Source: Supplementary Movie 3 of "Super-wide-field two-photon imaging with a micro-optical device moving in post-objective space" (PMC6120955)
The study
The authors build a small rotating mirror pair that sits between a two-photon microscope's objective and the brain and shifts the field of view, and use it to image neural activity in separate areas of the mouse neocortex.

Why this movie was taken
It is the stitch-imaging test. In an awake, head-fixed C57BL/6 mouse not trained in a task, layer 2/3 neurons of the left motor cortex express the red calcium indicator R-CaMP1.07 (AAV, synapsin promoter; 1100 nm excitation; brighter when calcium rises). Three adjacent fields (rostral forelimb area, an intermediate region, caudal forelimb area) were imaged in turn and stitched into one greyscale picture; overlaps are averaged, and the black corner blocks lie outside the fields. No areas are labelled in the frames, so which end is rostral is not certain. Motion-corrected. Stitched area about 1.2 × 3.5 mm; acquired at 3.1 Hz, played at 32× true speed; no clock or scale bar is visible, and the real time between movie frames is not stated.

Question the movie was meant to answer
Can calcium signals of individual neurons be followed across the stitched area, and where and when do they change?

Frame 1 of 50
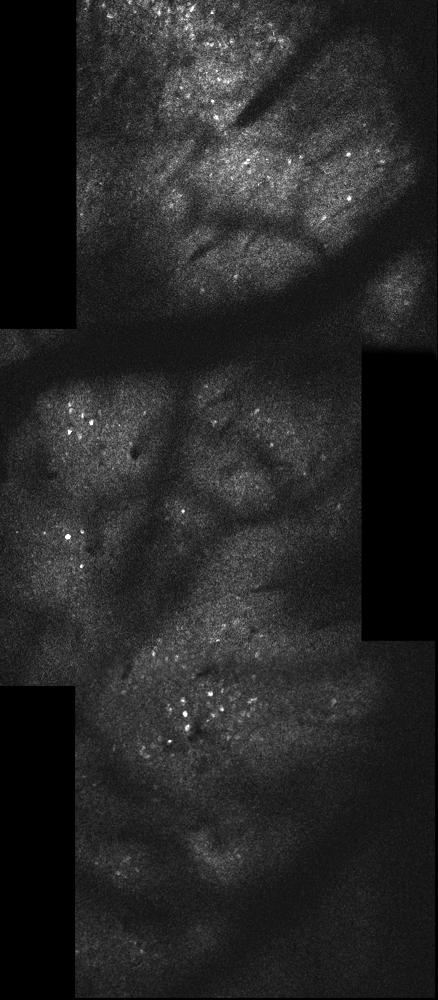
The tissue is layer 2/3 of the left motor cortex in an awake mouse, where excitatory neurons and local interneurons exchange signals within and between forelimb areas and drive deeper output layers. When one of these neurons spikes, voltage-gated channels admit calcium, which binds the calmodulin part of R-CaMP1.07 and brightens it; pumps and buffers then clear the calcium, so a burst should appear as a brief flash of the soma. The synapsin promoter restricts the sensor to neurons, and the fine haze between somata is mostly neuropil, the mesh of dendrites and axons. Blood vessels on the cortical surface shade the tissue below, so the broad dark band between one end field and the middle field, and its branches, are not silent cortex.

The experiment asks whether single cells can be followed across all three fields. Because these were imaged in turn, exact synchrony between areas cannot be judged.

At this moment a sparse subset of somata stands out: a dense group at the far edge of the more brightly labelled end field, scattered cells in the close-up, and small clusters in the middle and opposite end fields. One frame cannot separate high calcium from strong expression or persistently bright, unhealthy cells; only changes over time can.

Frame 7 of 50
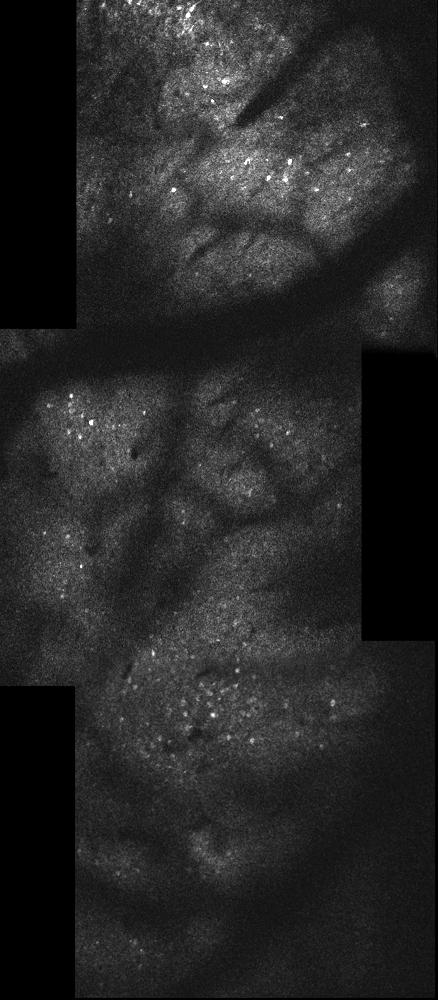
Individual layer 2/3 neurons are raising and clearing calcium on their own schedules, so many somata that stood out at first were active rather than merely strongly expressing or unhealthy. In the more brightly labelled end field, a neuron near the large vessel stays bright for several frames, then loses more than half of its signal by frame 7 but is still visible. Its close neighbour peaks only at frame 2, while a cell in the adjacent patch brightens by frame 3 and remains high, joined at frame 7 by another just beside it.

The brightest soma of the middle field fades after frame 3. In the opposite end field, the strongest cells dim and a looser set of moderately bright ones now stands out. Vessels and haze hold steady while neighbours diverge, which argues against tissue movement.

The brief flashes probably report short spike bursts. The sustained signals outlast them by several frames, so those cells probably fired repeatedly; slow clearance is less likely when other somata fade within two or three frames. What drives this turnover, perhaps spontaneous movement, is not recorded.

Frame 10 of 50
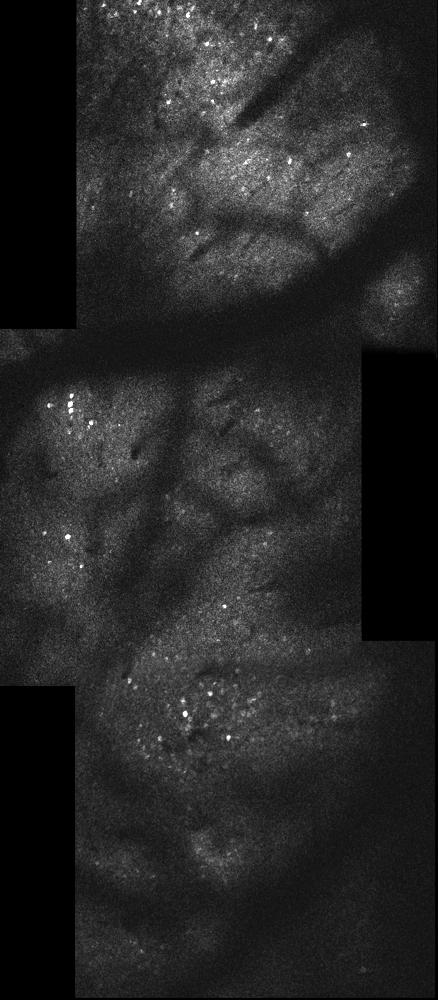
The active set of layer 2/3 neurons has shifted to other cells in all three fields, while most of their neighbours stay near baseline. In the close-up, one patch quietens cell by cell: one soma of the close pair loses its calcium signal by frame 9, and its partner dims but stays visible at frame 10. Meanwhile a neuron beside a small vessel brightens from frame 9 to 10, and another in the adjoining patch rises again.

In the middle field, three neighbouring somata and one beside them become bright by frame 10, while a separate cell rises at frame 9 and stays high. In the opposite end field, two neurons brighten from frame 8 and a third from frame 9, so even close neighbours differ in onset.

The clustered rise may reflect shared input or local recurrent excitation, though chance is possible. Sparse firing is typical of layer 2/3 in other work, where inhibitory interneurons restrain most cells; these frames cannot test that cause.

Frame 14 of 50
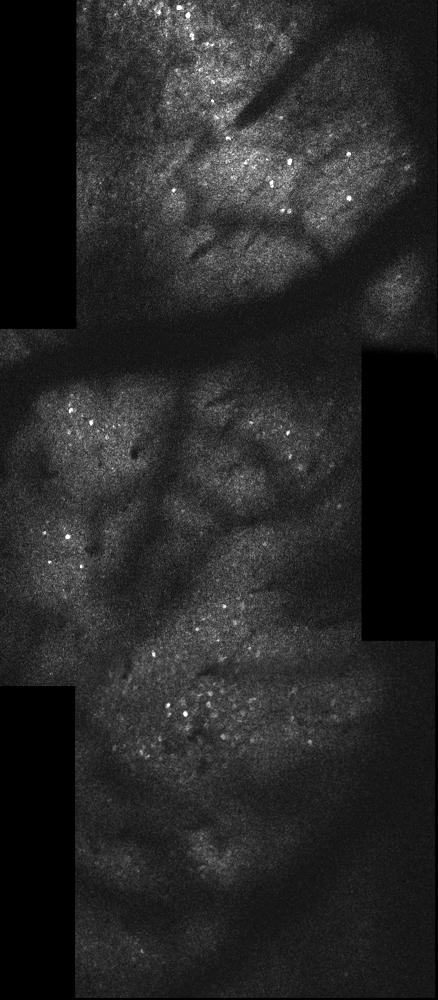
Layer 2/3 neurons keep taking turns cell by cell, and some now fire again after going quiet. In the brightly labelled end field, the neuron beside the small vessel loses most of its calcium signal by frame 11, so its event was brief. A cell in the adjoining patch rises sharply at frame 11 and stays high through 14, longer than the brief events nearby last, so it probably fires repeatedly. It is the same soma that was bright near the large vessel at the start. Another in that patch fades after frame 10 and returns at 14, as expected of a healthy cell that clears calcium between bursts.

Within a close pair, one soma peaks around frames 11 to 12 and its neighbour dominates at 14. Two adjacent cells near a vessel branch light up one after the other at 13 and 14. Such sequences could reflect local excitation, but equally separate inputs.

In the middle field, the clustered trio quietens from frame 12, leaving one soma clearly bright, while another cell nearby persists. Across the vessel, a few other cells brighten by 14. In the opposite end field, two of the strong cells fade while a different one brightens at 14.

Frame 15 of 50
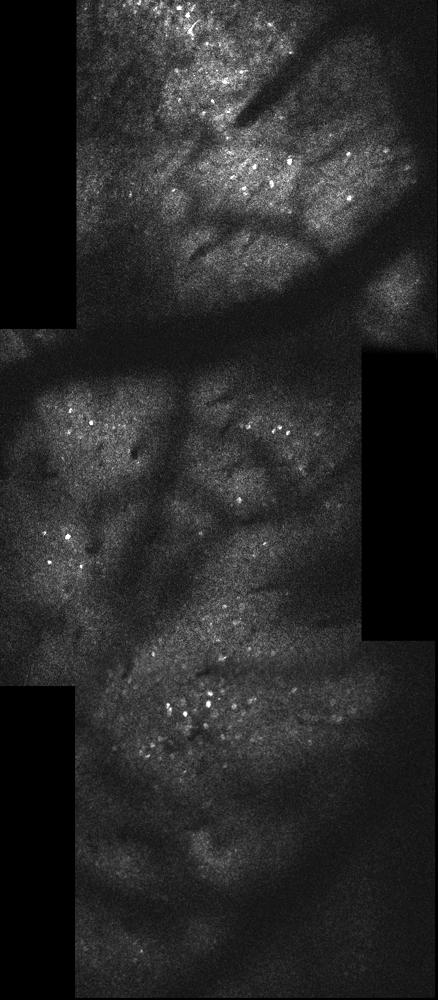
A shared signal now reaches all three motor cortical fields: the neuropil, the mesh of dendrites and axons, brightens by about a tenth within one frame step while the vessels stay dark. Somata and vessels keep their places and sharpness, so raised calcium explains this better than a focus change. Movement or arousal could drive it, but neither is recorded, and which field led cannot be told from sequential imaging.

The somata respond selectively. In the brightly labelled end field, several neurons in the central patch, including a close pair, rise from near the neuropil level, and others rise next to the large vessel. The sustained cells there and in the adjoining patch stay high, while the pair near the vessel branch falls almost to background, so its event was short.

Near the far edge of this field, a thin curved process lights up, perhaps a dendrite filled with calcium, though slight movement could also bring it into view.

In the middle field, a short row of cells and one isolated cell brighten across the vessel, while the upper cluster on the other side has thinned to a few cells. In the opposite end field, two adjacent neurons rise as a nearby one dims.

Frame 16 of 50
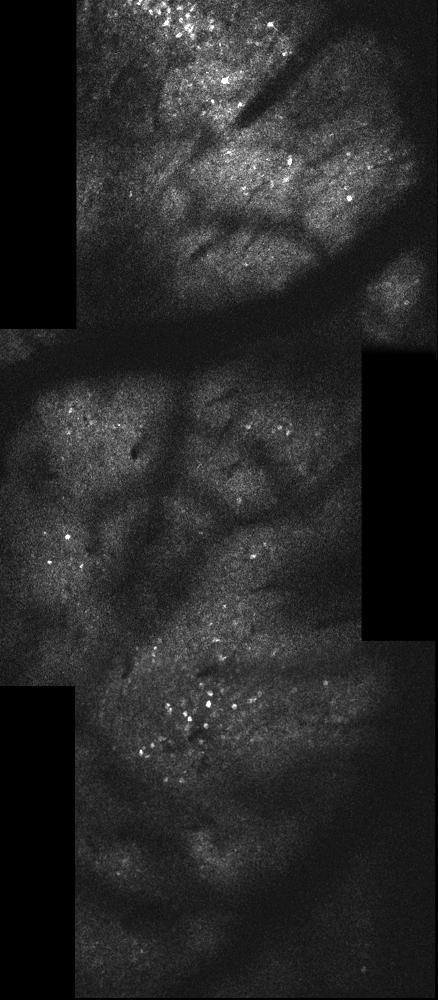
The shared neuropil signal fades in all three fields, most slowly in the brightly labelled end field, and somatic activity there is now strongest in the dense group at its far edge. Several of the neurons recruited at frame 15 in the central patch dim, some by about half, so their spiking was probably brief. One soma stays bright, a neighbour beside it rises as a nearby cell fades, and the persistent cell in the adjoining patch remains high.

At the far edge, many packed somata brighten together, as do two cells closer to the large vessel. Coming one frame after the neuropil rise, this could be a late part of the same shared input, or local excitation. The thin curved process there has vanished, so it may have been a brief dendritic signal or a movement artefact.

In the middle field, the row across the vessel dims while another cell brightens, and two established cells persist, but the upper cluster falls to its quietest so far. In the opposite end field, several neurons rise around a cell that stays bright, including a small group near its edge.

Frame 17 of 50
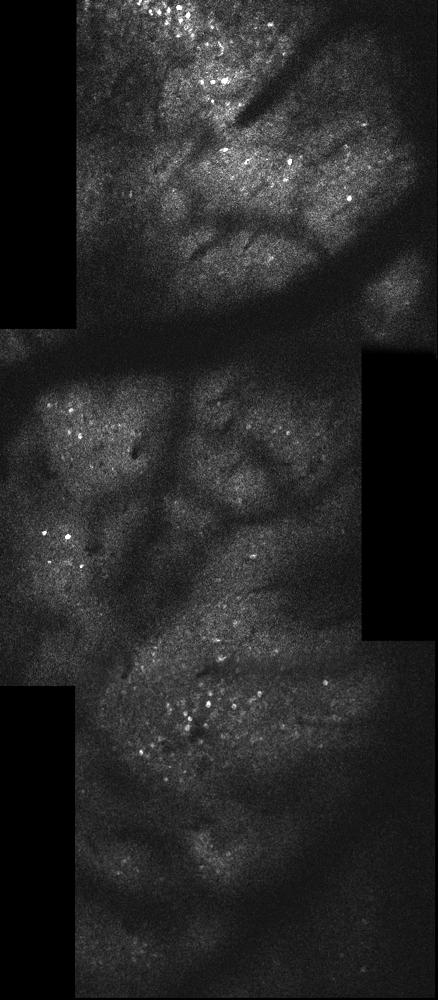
Calcium activity keeps changing hands among layer 2/3 neurons as the shared neuropil signal settles, with no wave seen crossing the cortex. In the brightly labelled end field, the far-edge group stays active, and cells beside the large vessel now join the persistent soma there to form a short row. In the central patch, two neurons away from the vessel branch brighten as a dim pair nearby fades, while the sustained cells here and in the adjoining patch stay high, probably through repeated spiking. A second thin curved process lights up near the far edge, roughly 0.1 mm from the one at frame 15, so a different process is active or in view; a calcium-filled dendrite is one reading, slight movement another.

In the middle field, one neuron rises sharply beside a steadily bright cell while another close by dims, a clear sign of separate firing. A small cluster also strengthens as the row across the vessel fades further. In the opposite end field, two outlying cells gain signal, while several clustered cells decline around a core that stays active.

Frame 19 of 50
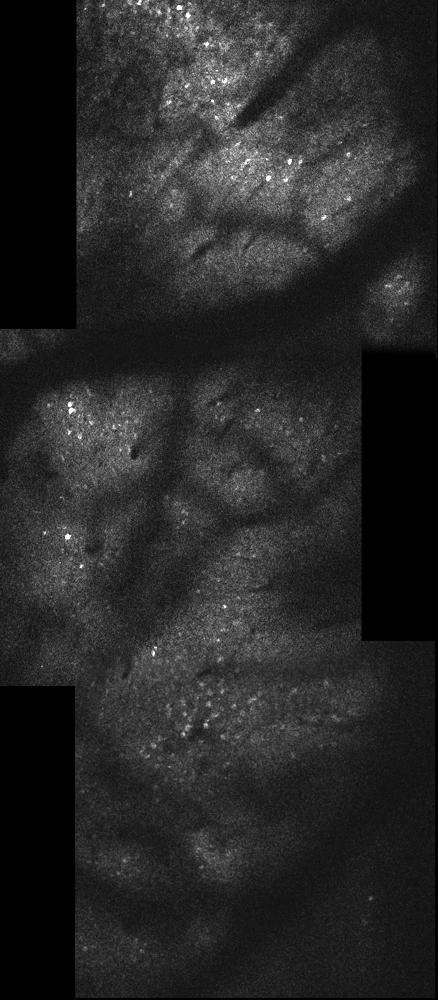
A layer 2/3 neuron that carried a long calcium signal now quietens, while close neighbours take their turn. In the brightly labelled end field, the soma in the adjoining patch that had stayed high since frame 11 fades through frames 18 and 19. Its sensor was therefore not permanently bright, and its firing has probably slowed or stopped. Two other cells in that patch rise from frame 18: one peaks there and is already fading at 19, while the other is still climbing. In the central patch a neuron strengthens beside the persistently bright soma. The far-edge group and the row by the large vessel thin out.

In the middle field, the cell that fired sharply at 17 holds at 18 and halves at 19, as expected when pumps clear calcium after a burst, while its steady neighbour stays bright. Two touching somata in the upper cluster become bright by 19 as the cell that led at 18 dims; shared input is possible.

In the opposite end field, the bright core gives way to many moderately active cells, and an adjacent pair near the overlap with the middle field lights up.

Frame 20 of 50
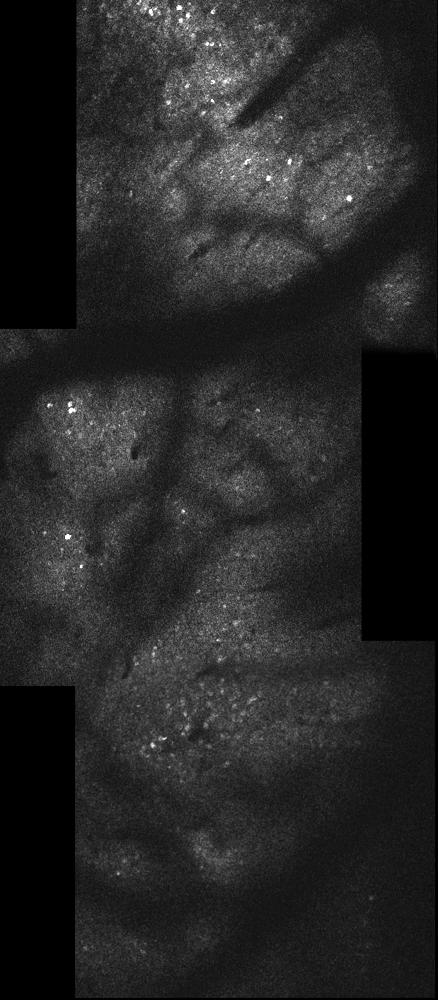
Layer 2/3 neurons that rose together are now separating, so any shared drive does not hold them in step. In the brightly labelled end field, the two cells that rose in the adjoining patch from frame 18 both lose signal, while the long-active soma that had just faded there jumps back within one step to become the brightest, a fresh burst in the same neuron. The far-edge group, which had thinned out, brightens again slightly, which looks like renewed firing. In the central patch, two bright somata persist as close neighbours of each fade.

In the middle field, the touching pair stays high and a third soma beside it joins, while cells just below lose signal. Across the vessel, one isolated neuron rises sharply from a dim group, so recruitment there is not clustered.

In the opposite end field, the pair near the overlap loses about half of its signal within one step, evidence of a short event. Many moderately active cells also dim, while a small group at that cluster's edge and one distant neuron brighten.

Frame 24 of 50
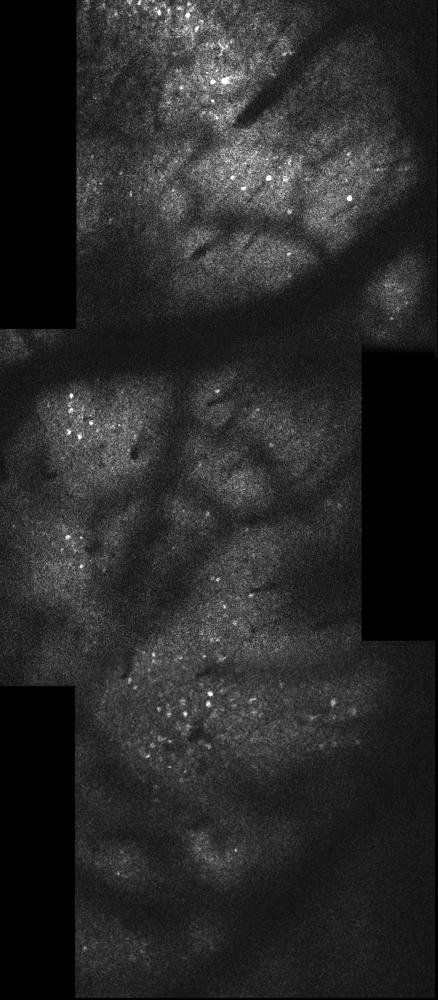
Layer 2/3 activity passes to new cells while a few neurons hold their calcium high, and at frame 24 a shared signal returns: the neuropil brightens by about a tenth in all three fields in one step while the vessels stay dark. Movement or arousal could drive it, but is not recorded.

In the central patch of the brightly labelled end field, the elongated bright soma fades stepwise from frame 20 to 24. The bright soma beside it dips at 21 and recovers over the next frames, probably a lull in firing followed by another burst, and two neighbours reach clear brightness only at 24. The leading cell of the adjoining patch barely changes. Cells beside the large vessel also intensify at 24.

In the middle field, the touching pair stays high at 21 and then weakens, while cells just below it rise from 22 and form a looser group by 24. The brightest neuron farther away dims, as it did around frames 5 to 8, so it is active rather than permanently bright. The isolated neuron across the vessel decays by 22.

In the opposite end field, the group at the cluster's edge declines after 21. A close pair within the cluster and an outlying neuron strengthen over 23 and 24.

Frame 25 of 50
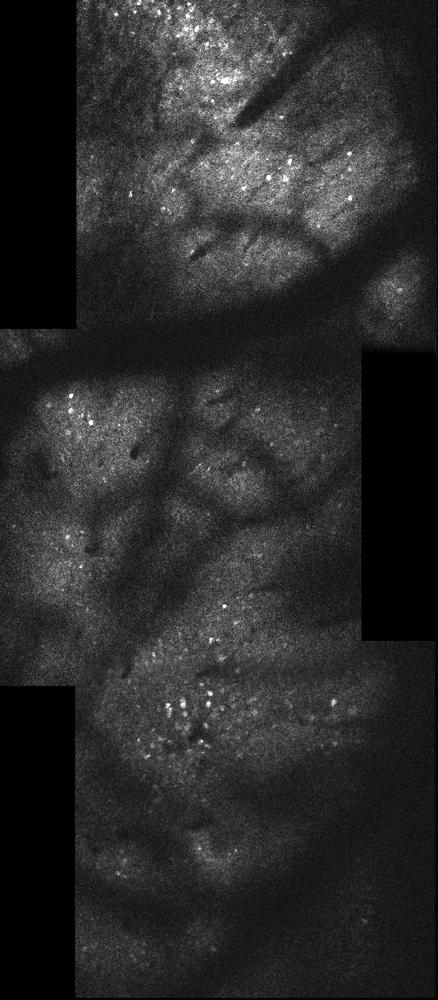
The shared signal reaches its peak: neuropil brightens in all three fields, by about a fifth in the brightly labelled end field and a sixth in the others, and an unusually large number of layer 2/3 somata rise in this one step. Vessels barely brighten, so they stand out more sharply, and somata and vessels keep their pattern and place; this favours raised calcium in dendrites and axons over a focus shift. Arousal-linked neuromodulatory input is known to be coordinated across the dorsal cortex of awake mice (PMC10238096), and it or movement could drive this, but neither is recorded here.

In the central patch of the brightly labelled end field, a cell beside the patch's edge rises from the haze and its neighbour strengthens, while one that reached clear brightness at frame 24 fades again. In the adjoining patch, the leading cell dims as others rise, and cells on the opposite side of the central patch and near the tip of the large vessel also light up.

In the middle field, the loose group loses its lower cells while three persist, so somata do not simply follow the neuropil. In the opposite end field, two adjacent neurons brighten sharply as the close pair weakens, and the outlying neuron holds.

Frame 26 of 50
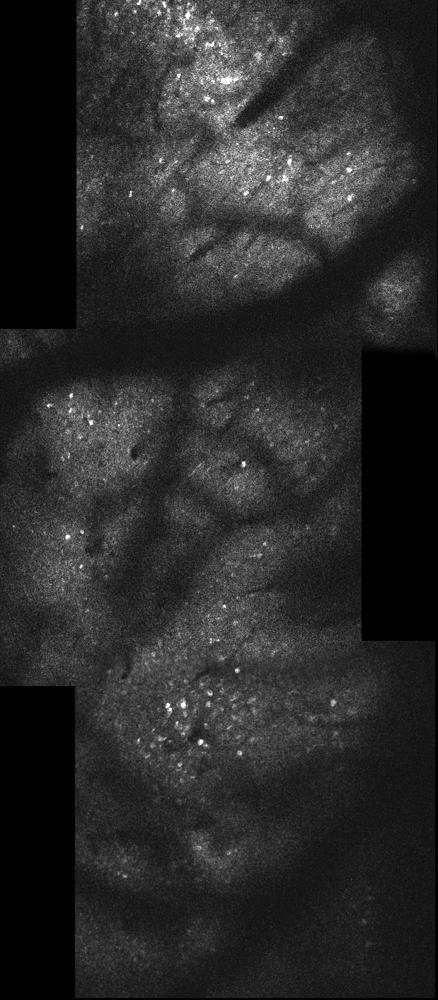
The shared neuropil signal is past its peak but still raised in all three fields, while layer 2/3 somata beneath it swap between close neighbours, so the common input does not hold them together. In the adjoining patch of the brightly labelled end field, the upper bright neuron begins to fade as the cell just below it rises, while a third stays high and one nearer the large vessel band returns to background. In the central patch, one soma gives way to another almost touching it. Its companions keep their positions, so this looks like separate firing rather than tissue movement. Several cells around the patch also lose signal, evidence of short events.

In the middle field, an isolated neuron across the vessel jumps to among the brightest in the field within one step, probably a fresh spike burst. Its dim neighbours argue against a focus change.

In the opposite end field, activity is at its broadest: two neurons on the cluster's far side and one near the overlap rise, and the pair recruited at frame 25 stays bright, as some earlier cells dim; the outlying neuron persists.

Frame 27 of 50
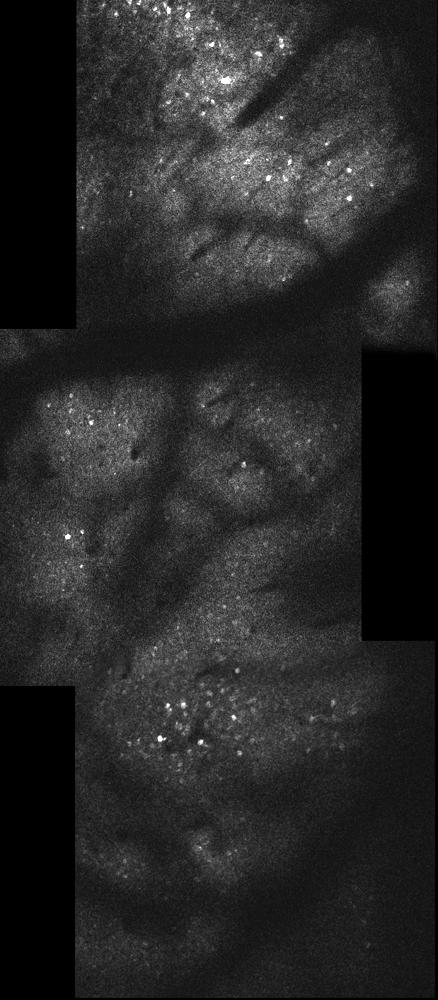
The field-wide neuropil signal is now largely cleared, and layer 2/3 recruitment turns to the adjoining patch of the brightly labelled end field, where about four neurons rise from the haze in one step around two cells that stay high. The upper cell there completes its fade, and because its neighbours hold their signal, this looks like a short event ending rather than lost focus. In the central patch, one soma strengthens and a small spot brightens away from it, while another cell loses over a third of its signal. Several cells beside the large vessel near the far-edge group also light up, perhaps through shared input, though separate drives are equally possible.

In the middle field, the isolated neuron that jumped at frame 26 already loses about a third of its signal, as expected when calcium is cleared after a brief burst. A long-active cell on the other side persists.

In the opposite end field, two neurons in the cluster become bright within one step. The outlying neuron dims by about a third as dimmer cells near it gain signal.

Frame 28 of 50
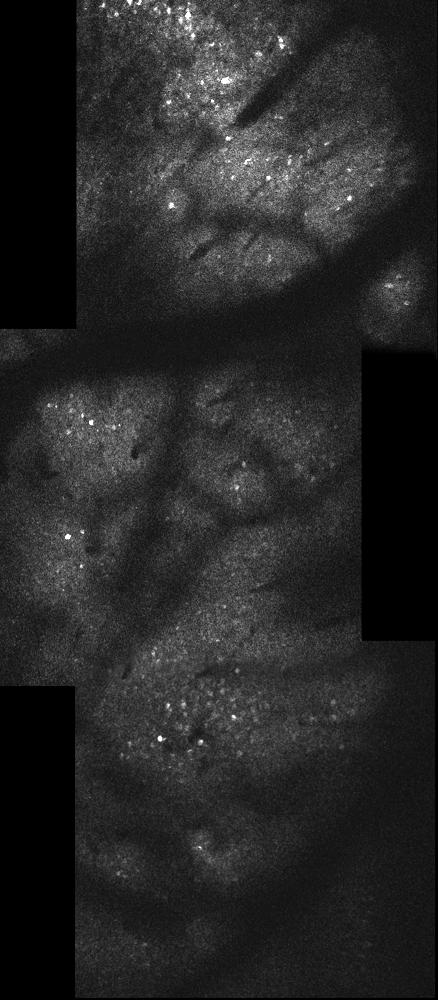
Layer 2/3 recruitment in the brightly labelled end field moves from the adjoining patch to its surroundings. One of that patch's two sustained cells drops sharply while the other stays high, and at least one cell recruited at frame 27 returns to background, probably after brief spiking. Meanwhile a neuron in a small patch on the opposite flank jumps from the haze to among the brightest here, another rises near the large vessel's tip, and a few cells light up in the small island across the broad vessel band. These separated sites suggest independent drives or scattered shared input rather than local spread. Slightly smeared somata hint at motion, which could account for weaker changes but not for these jumps.

In the middle field, a neuron across the vessel fades as a cell close by brightens, while several upper-cluster cells gain signal and the long-active soma persists. In the opposite end field, much of the cluster quietens, including one of its brightest somata, leaving one cell clearly dominant.

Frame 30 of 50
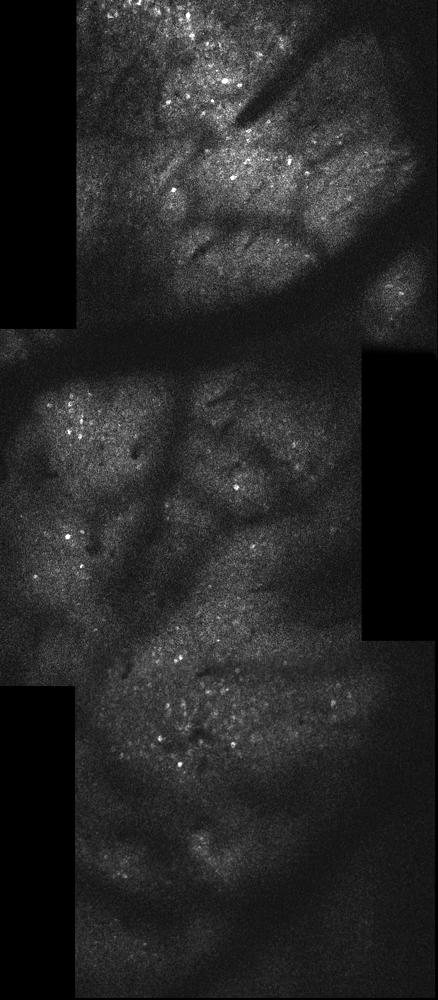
Layer 2/3 neurons in the adjoining patch of the brightly labelled end field fall quiet: its last sustained cell fades stepwise through frames 29 and 30, as expected when firing slows and pumps clear calcium. On the opposite flank, the neuron that jumped at 28 dims at 29, when a second soma beside it is also visible, and only that second soma remains by 30. Their overlap shows two cells firing in turn, not one shifted by movement. In the central patch, one soma rises at 29 and holds while an established cell fades, and a tight pair at the patch's edge becomes bright at 30. Some cells near the large vessel's tip look ring-shaped, probably because the sensor is kept out of their nuclei.

In the middle field, the leading upper-cluster cell gives way to a short column of neighbours, perhaps through shared input. The neuron across the vessel strengthens at 29 and holds, and the long-active soma persists.

In the opposite end field, the dominant cell finally dims at 30 as another lights nearby, while an adjacent pair near the overlap stays active from 29.

